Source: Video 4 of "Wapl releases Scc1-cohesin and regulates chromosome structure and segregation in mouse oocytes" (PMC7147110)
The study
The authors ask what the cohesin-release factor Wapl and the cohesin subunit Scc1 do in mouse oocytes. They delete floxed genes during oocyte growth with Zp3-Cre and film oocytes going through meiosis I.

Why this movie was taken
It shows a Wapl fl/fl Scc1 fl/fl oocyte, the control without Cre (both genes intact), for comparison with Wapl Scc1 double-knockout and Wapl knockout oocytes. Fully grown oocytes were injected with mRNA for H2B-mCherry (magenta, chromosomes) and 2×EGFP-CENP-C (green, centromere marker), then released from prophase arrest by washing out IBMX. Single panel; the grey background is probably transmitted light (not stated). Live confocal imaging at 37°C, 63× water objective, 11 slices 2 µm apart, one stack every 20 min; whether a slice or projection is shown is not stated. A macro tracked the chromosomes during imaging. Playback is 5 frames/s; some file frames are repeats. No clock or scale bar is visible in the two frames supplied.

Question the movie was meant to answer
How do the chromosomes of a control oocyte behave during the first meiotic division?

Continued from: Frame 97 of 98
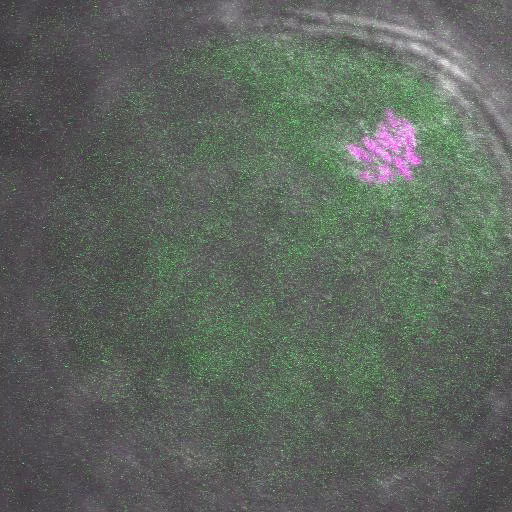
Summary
A meiosis I oocyte must hold homologs together while its spindle captures them, then release arm cohesion while keeping sisters joined. Times are approximate and assume each 20-min stack fills two file frames. The oocyte begins with clumped chromatin (frame 1, 0 h), then spreads compact bodies, probably bivalents (frame 13, about 2 h). It gathers them from about frame 25 (4 h); by frames 43–49 (7–8 h) they span little over a third of their widest area and form an oblique belt, probably a forming metaphase plate seen at an angle. The group keeps this size until anaphase and moves toward the cortex. Homologs part abruptly by frame 61 (about 10 h), probably through separase cleaving arm Rec8. One set enters the first polar body (frames 63–67, about 10 h 20 min to 11 h). The retained chromosomes stay condensed without a visible nucleus, loosen (frame 71, about 11 h 40 min), regroup and finish as a compact fan (frame 97, about 16 h), consistent with metaphase II. Spindle, cohesin and separase are unlabelled, so their roles come from other work.

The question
The movie answers the question partly. The control oocyte condenses and individualises its chromosomes, draws them into a compact belt without separating them for hours (frames 13–59), and makes one clear division into two sets (frames 61–63). It extrudes one set (frames 65–67) and keeps the other condensed and grouped (frames 71–97). No chromosome is convincingly left behind, and no second division occurs. Another control, the Wapl fl/fl oocyte of Video 1, also gathers its bivalents and divides at about 10 h, whereas the Wapl knockout of Video 6 stretches chromosomes into long threads between the parting sets. Focus shifts, overlap and incomplete views prevent counting 20 chromosomes per set, so accurate segregation is unproven. Bi-orientation and sister-centromere pairing are unreadable because 2×EGFP-CENP-C is mostly diffuse. One oocyte gives a baseline, but cannot show what Wapl or Scc1 does.

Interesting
1. The bivalents gather progressively over about 3–4 h and then stay in a belt for 2–3 h, with single bodies still changing places, before anaphase (frames 25–59). Kinetochores may be correcting the last attachments, with checkpoint signalling delaying APC/C. I am fairly sure of the gathering, less of the cause, since tilt and focus contribute. Test: film tubulin, Mad2 and tracked kinetochores, with and without Aurora B/C inhibition.

2. The retained set loosens deep in the cytoplasm after division and ends as elongated chromosomes pointing outward (frames 71–97). Meiosis II spindle assembly may begin away from the cortex, with dyads later arranged around a face-on plate. I have low to moderate confidence. Test: image tubulin, actin and the full volume, then stain centromeres in fixed oocytes.

3. The polar-body chromosomes appear scattered while the retained set is clustered (frames 67–71). The polar body may fail to build a functional second spindle. I am fairly sure of the difference at that time, but unsure of its cause; the set later leaves view. Test: compare tubulin and a Cdk1-activity reporter in both compartments.

